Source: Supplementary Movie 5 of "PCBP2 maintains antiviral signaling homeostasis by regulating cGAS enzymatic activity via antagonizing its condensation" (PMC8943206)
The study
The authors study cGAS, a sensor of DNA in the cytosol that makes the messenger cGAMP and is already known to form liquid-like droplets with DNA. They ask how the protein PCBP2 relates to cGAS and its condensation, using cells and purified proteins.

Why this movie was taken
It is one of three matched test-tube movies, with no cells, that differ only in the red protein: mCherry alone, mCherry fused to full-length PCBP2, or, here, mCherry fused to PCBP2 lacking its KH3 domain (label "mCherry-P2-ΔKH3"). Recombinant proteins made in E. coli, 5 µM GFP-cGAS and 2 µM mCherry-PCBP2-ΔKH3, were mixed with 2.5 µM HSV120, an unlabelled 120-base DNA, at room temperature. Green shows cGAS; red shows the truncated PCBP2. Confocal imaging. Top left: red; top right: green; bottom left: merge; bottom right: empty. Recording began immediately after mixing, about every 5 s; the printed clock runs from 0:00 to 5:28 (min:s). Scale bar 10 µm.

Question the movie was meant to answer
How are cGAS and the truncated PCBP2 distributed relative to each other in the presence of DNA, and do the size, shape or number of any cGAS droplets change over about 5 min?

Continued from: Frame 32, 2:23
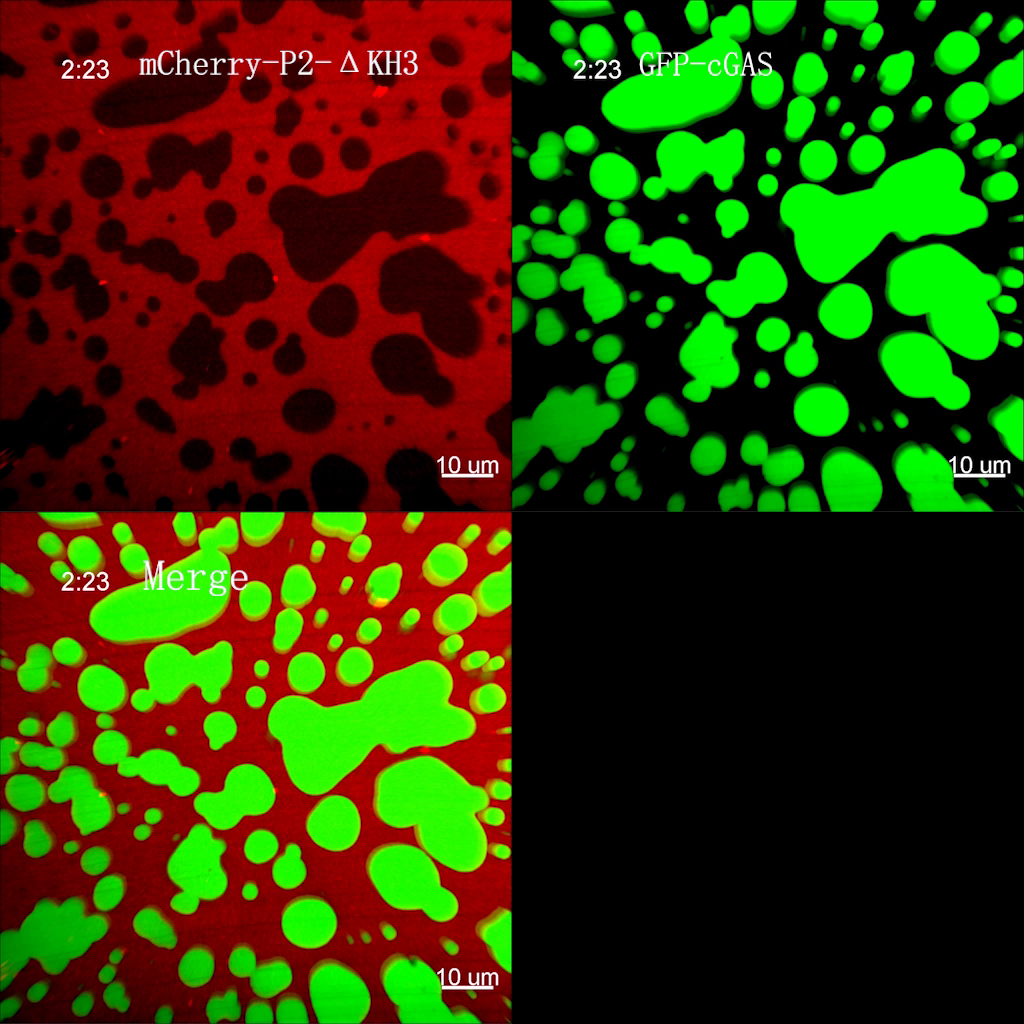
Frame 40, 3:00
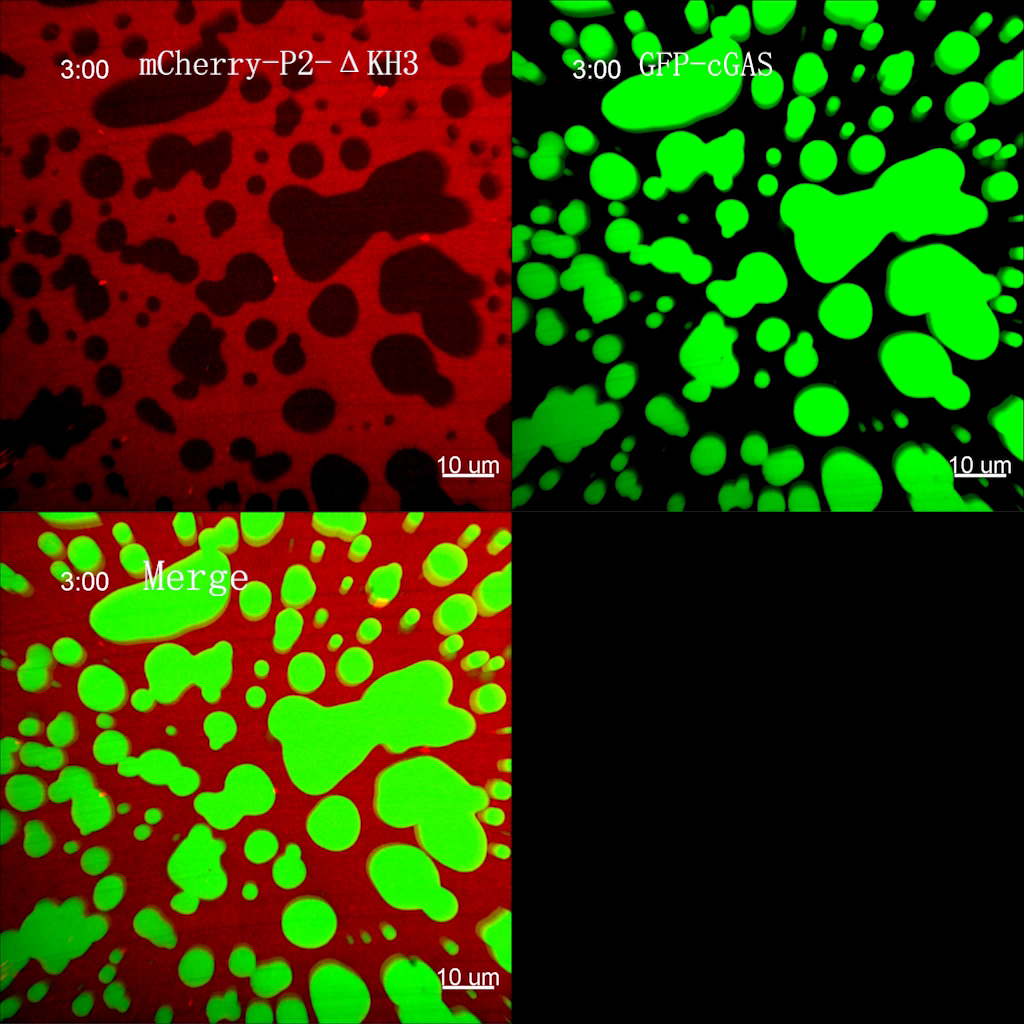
The cGAS condensates did not visibly change over these 37 seconds. The small droplet joined to the three-lobed body at 2:23 still hangs on by the same narrow neck, the droplet touching the lobed chain has not merged further, and nothing arrives, shrinks or dissolves. PCBP2-ΔKH3 stays in the surrounding solution, with its holes and even its small specks exactly where they were.

This rest says little about how fluid the cGAS phase is. It fits the rhythm of change every 46 seconds, so the display is probably still holding the image from 2:23, and the necks cannot be timed within it. The next informative view should come near 3:09. If the new joins have widened or rounded by then, the condensate is a slow liquid; if they keep their waists, a gel-like interior, adhesion to the glass, or contact without true fusion becomes more likely.

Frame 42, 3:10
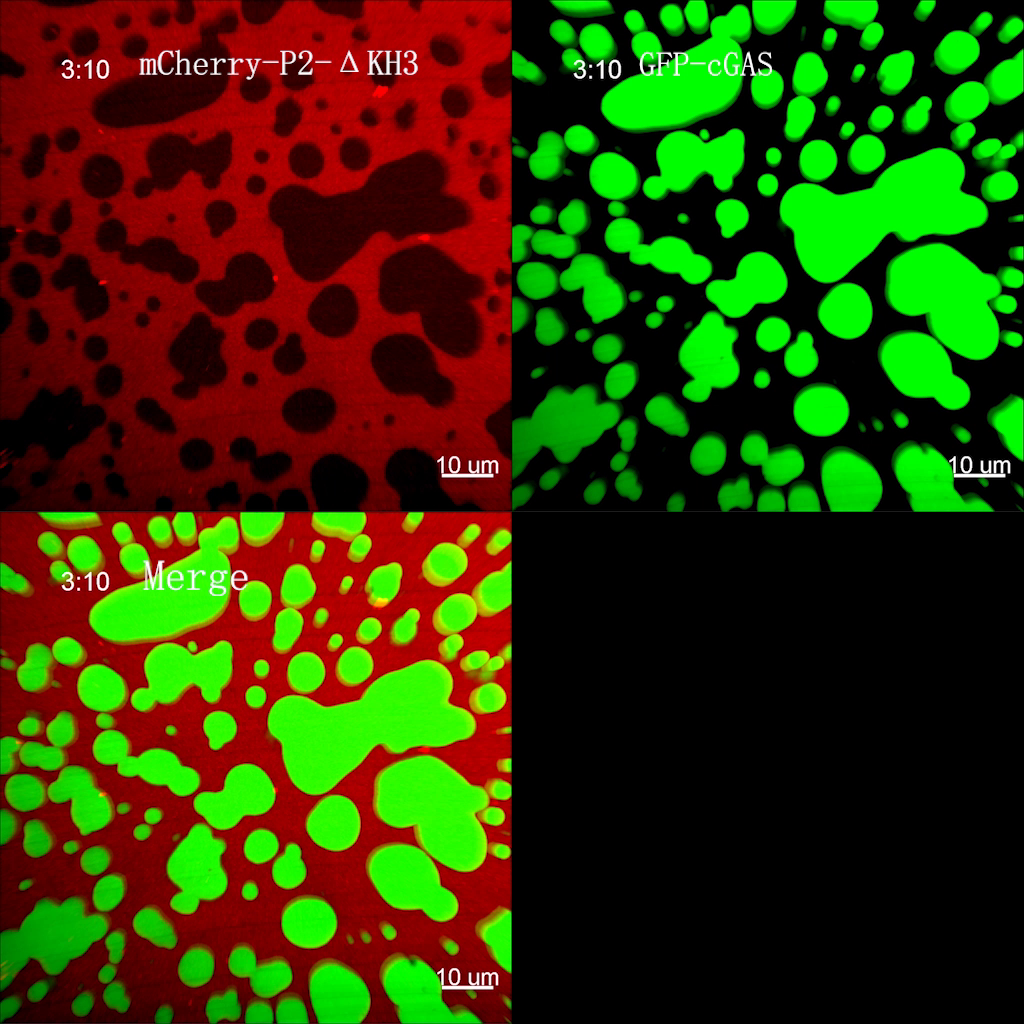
The cGAS condensates gain more material, and the older joins are slowly relaxing. A roughly 2 µm droplet appears in the notch of a lobed body without touching it, another of about 5 µm appears near the field edge, and a few small droplets elsewhere lengthen or gain a lobe, probably because newcomers have landed against them. These arrivals are much smaller than the lobed body seen at 0:51, as expected if large droplets sink first and small ones follow slowly.

The change comes on the predicted 46-second beat, so the image has probably refreshed. Both joins from 2:23 are wider by roughly 0.2–0.4 µm, in cGAS and in the matching PCBP2-ΔKH3 holes, and the older bridge from 1:37 has widened by about 0.2 µm. Older isolated droplets change far less, so brightness alone does not explain it. The cGAS phase therefore probably flows slowly into these necks, with surface tension pulling the partners together; adhesion to the glass may be holding the outlines back.

PCBP2-ΔKH3 stays outside the established condensates, with no visible shell and no sign of dissolving them. Some of its bright specks shift or appear, consistent with small drifting aggregates.

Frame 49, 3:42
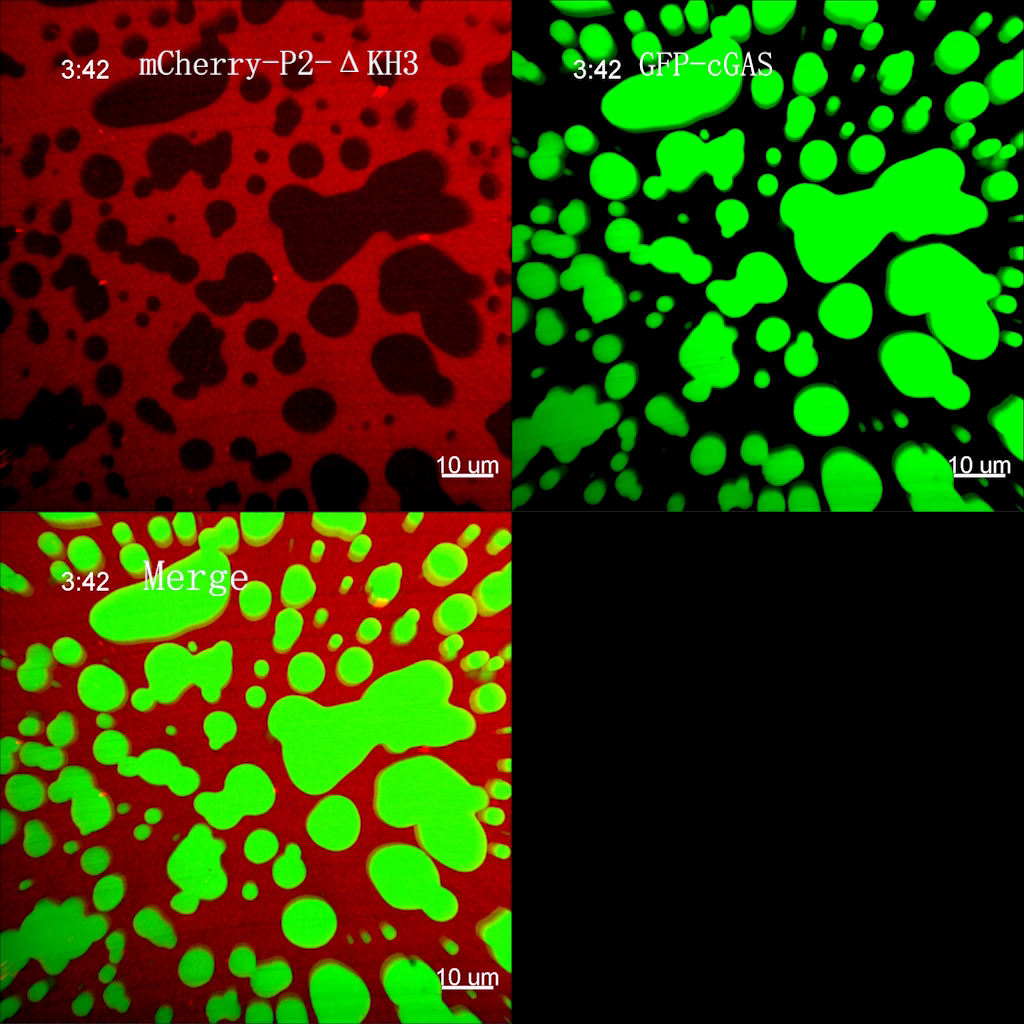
The cGAS condensates show no visible change over these 32 seconds: no droplet arrives, fuses, shrinks or rounds up. The small droplet that appeared in the notch of a lobed body at 3:10 still sits there without touching it, and both joins from 2:23 keep their narrow waists. PCBP2-ΔKH3 stays in the surrounding solution and is still depleted from the condensates. Even its small specks, which should drift if they are free aggregates, have not moved.

This stillness fits a held image better than a truly frozen system, so it adds no independent evidence for gelation, pinning or lasting exclusion of the truncated protein. The next informative view should come near 3:56. A liquid cGAS phase would be expected to draw the notch droplet in and smooth the contact once the two touch, whereas a persistent cleft would favour a gel-like interior or adhesion to the glass.

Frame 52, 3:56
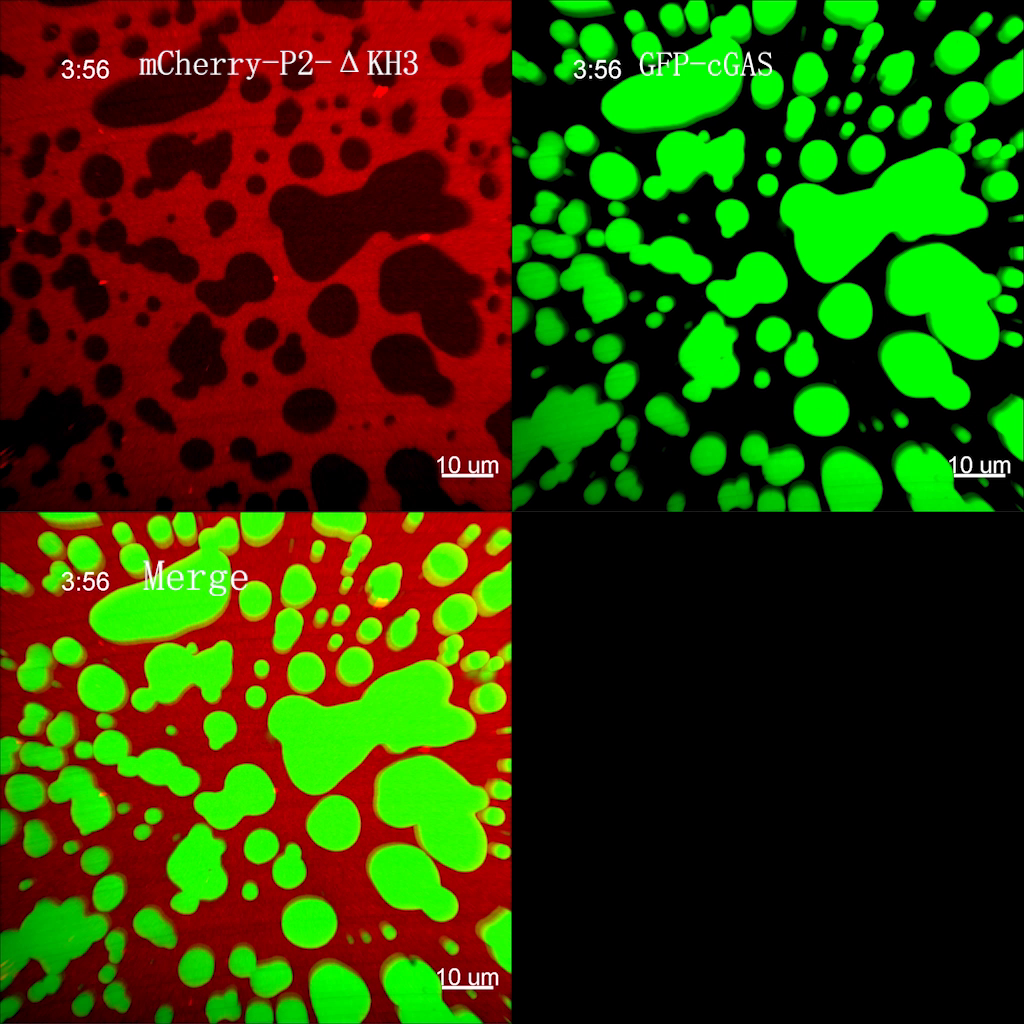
The cGAS condensates keep growing by arrival and contact. The droplet that sat apart in the notch of a lobed body at 3:42 now joins its wall on one side, as expected if slight spreading of either partner, or extra material landing, closed the gap; a cleft stays open on its other side. Several droplets about 3–4 µm across also appear, some among other small ones and others near the field edge, probably late-settling droplets too small to sink early. One lands against a round droplet at the end of a lobed chain, material bridges the largest body to a string of small droplets at its end, and the irregular body in the dim corner gains a link to a neighbour below it.

The changes come on the predicted 46-second beat, so this is probably a refreshed image, and the new joins could be up to about 46 seconds old. The joins from 2:23 widen again, by about 0.1–0.3 µm, one of them more slowly than before. Slowing neck growth is what a viscous liquid shows as the curvature driving it fades, although pinning of the edges to the glass, or stiffening, could also slow it.

PCBP2-ΔKH3 is depleted where clear newcomers appear, and still neither prevents contact nor visibly dissolves the cGAS phase.

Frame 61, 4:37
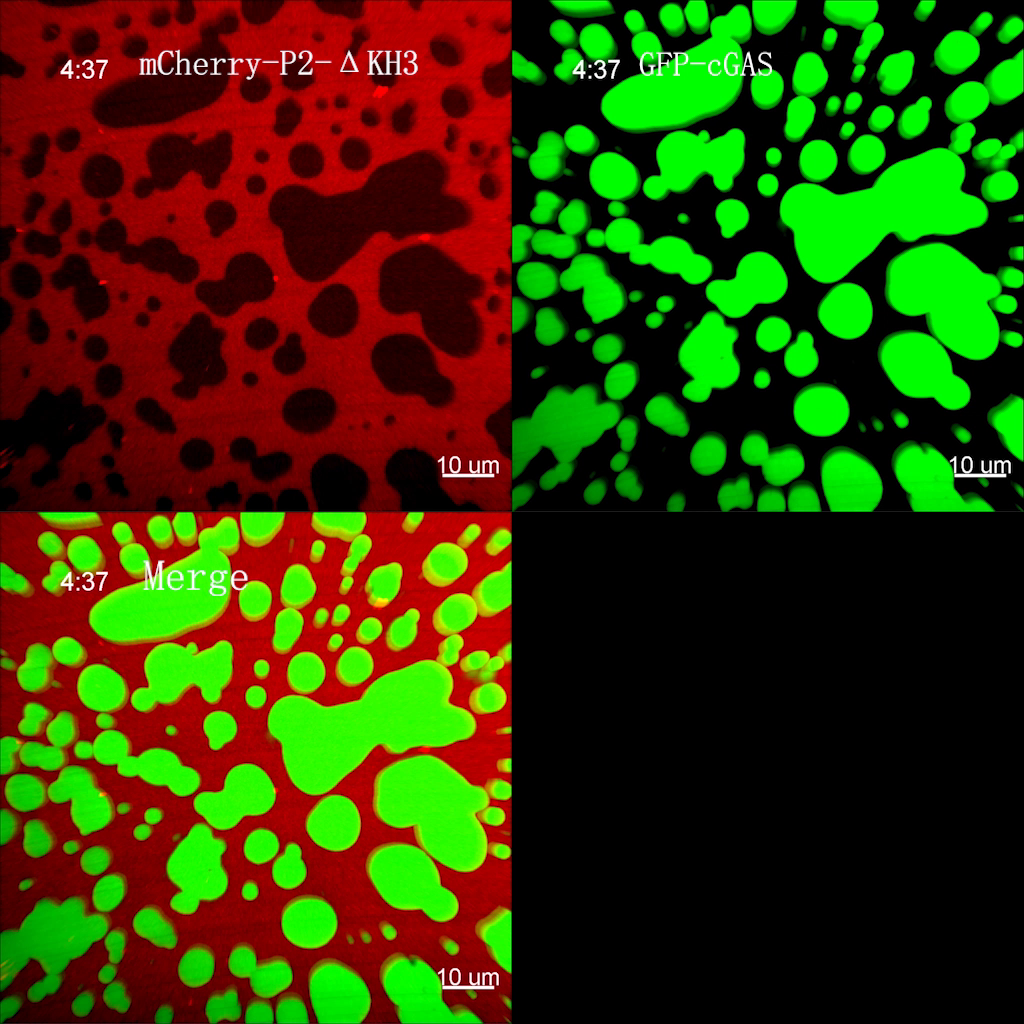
The cGAS condensates and the surrounding PCBP2-ΔKH3 did not visibly change over these 41 seconds. The droplet that joined the wall of its lobed neighbour at 3:56 keeps its narrow contact and open cleft, nothing arrives or shrinks, and even the truncated protein's small specks hold their places.

This fits the held-image rhythm, so the unrelaxed contact is not new evidence for gelation or pinning, and continued exclusion of PCBP2-ΔKH3 has not been independently retested. If the rhythm is right, the movie so far contains only about six distinct views of the system, the latest from about 3:56. The evidence on fluidity therefore rests on comparing those views, in which small droplets accumulate and necks formed by 1:37 and 2:23 widen slowly while larger, older lobes hardly change.

The next informative view should come near 4:42. Widening of the notch contact would point to a slow liquid there too; an unchanged cleft would favour local adhesion to the glass, a stiffer interior, or touching without fusion.

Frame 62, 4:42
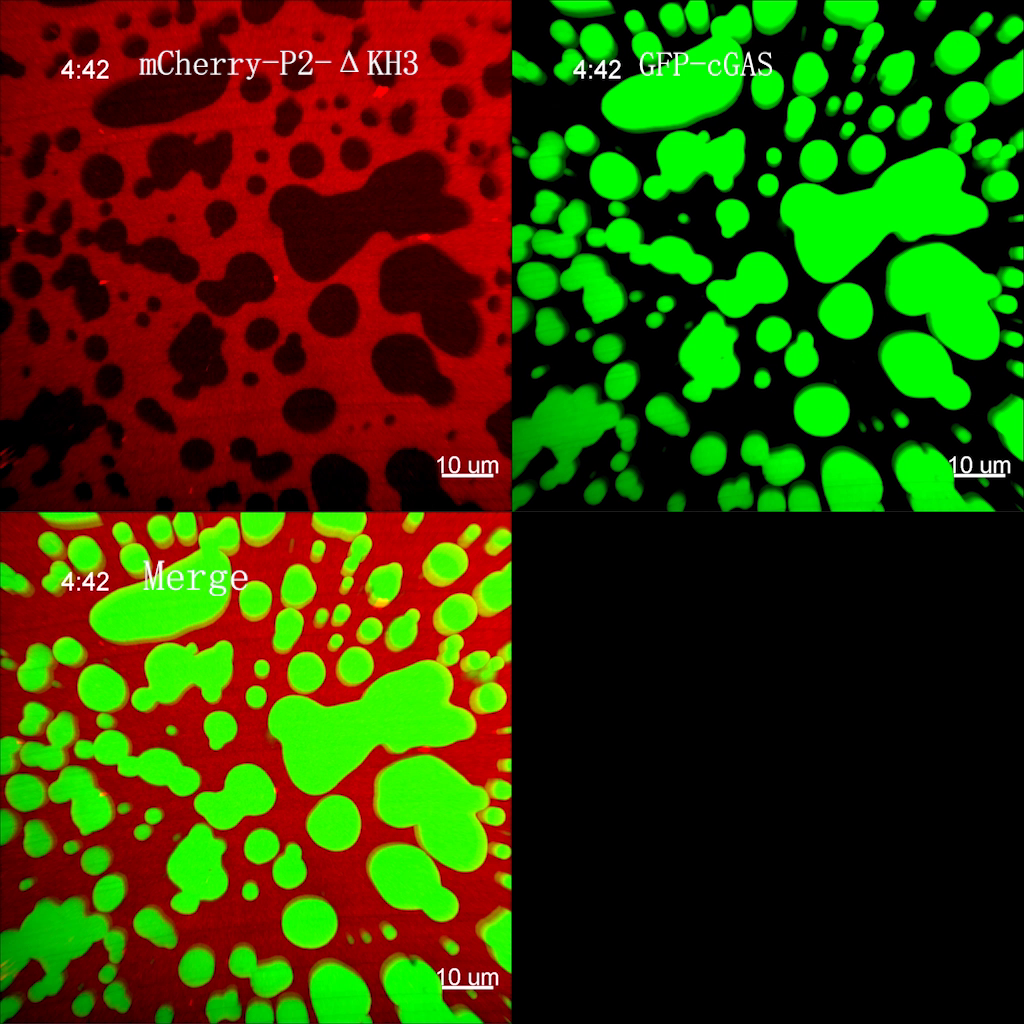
The cGAS condensates gain little new material now, but their joins go on relaxing. The main arrival is a droplet about 3–4 µm across at the field edge. The irregular body in the dim corner now meets the neighbour beside it through a neck of 2–3 µm, though blur there makes real fusion uncertain, and its link to the droplet below has thickened. PCBP2-ΔKH3 specks shift in the same step, so the image has probably refreshed on the predicted 46-second beat.

This makes the shapes informative. Between 3:56 and now, the young join between a small newcomer and the round droplet at the end of the lobed chain widens by about 0.4–0.8 µm. The joins from 2:23 widen by only about 0.1–0.2 µm, and the small notch contact hardly changes. Fast early widening that then slows is expected of viscous coalescence, so the cGAS phase is probably a slow liquid whose edges may be held by the glass. The unequal behaviour of the notch contact fits local pinning or contact without true fusion.

PCBP2-ΔKH3 remains depleted from the condensates, without a visible shell, and neither visibly dissolves them nor stops new contacts.

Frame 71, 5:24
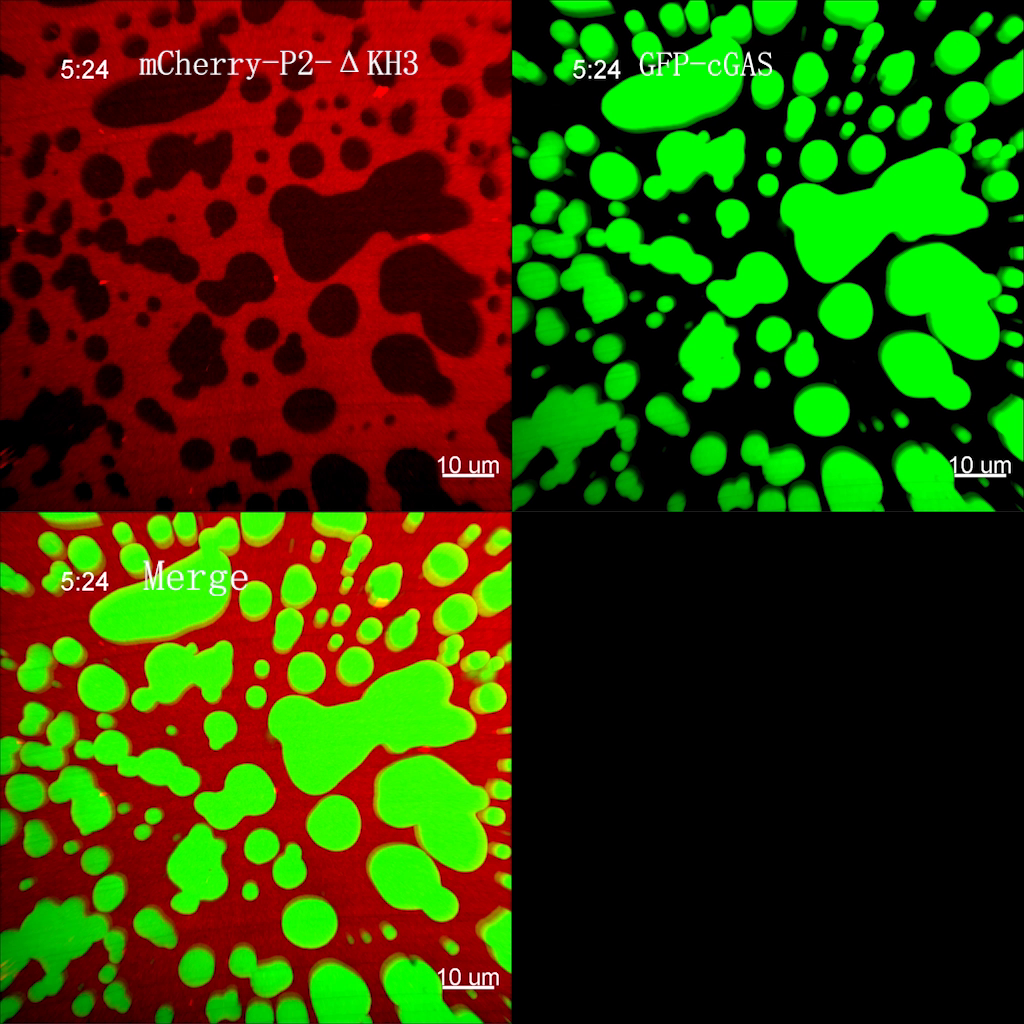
The cGAS condensates and the surrounding PCBP2-ΔKH3 did not visibly change over these 42 seconds. The droplet in the notch keeps its narrow contact, the other necks keep the widths they had at 4:42, no droplet arrives, shrinks or dissolves, and even the truncated protein's specks stay fixed. This again fits an image held since 4:42, so it adds no independent evidence for gelation, pinning or lasting exclusion.

The movie therefore probably offers only about seven distinct views of the system so far. Compared with one another, they show cGAS condensates gaining material mainly by arrival and contact, with necks that widen slowly after joining and no detectable ripening. PCBP2-ΔKH3 is depleted from the clearly resolved condensates and does not visibly dissolve them. Whether the missing KH3 domain explains this lack of effect needs the full-length and mCherry-alone movies. The next refresh is due near 5:28, the end of the recording.

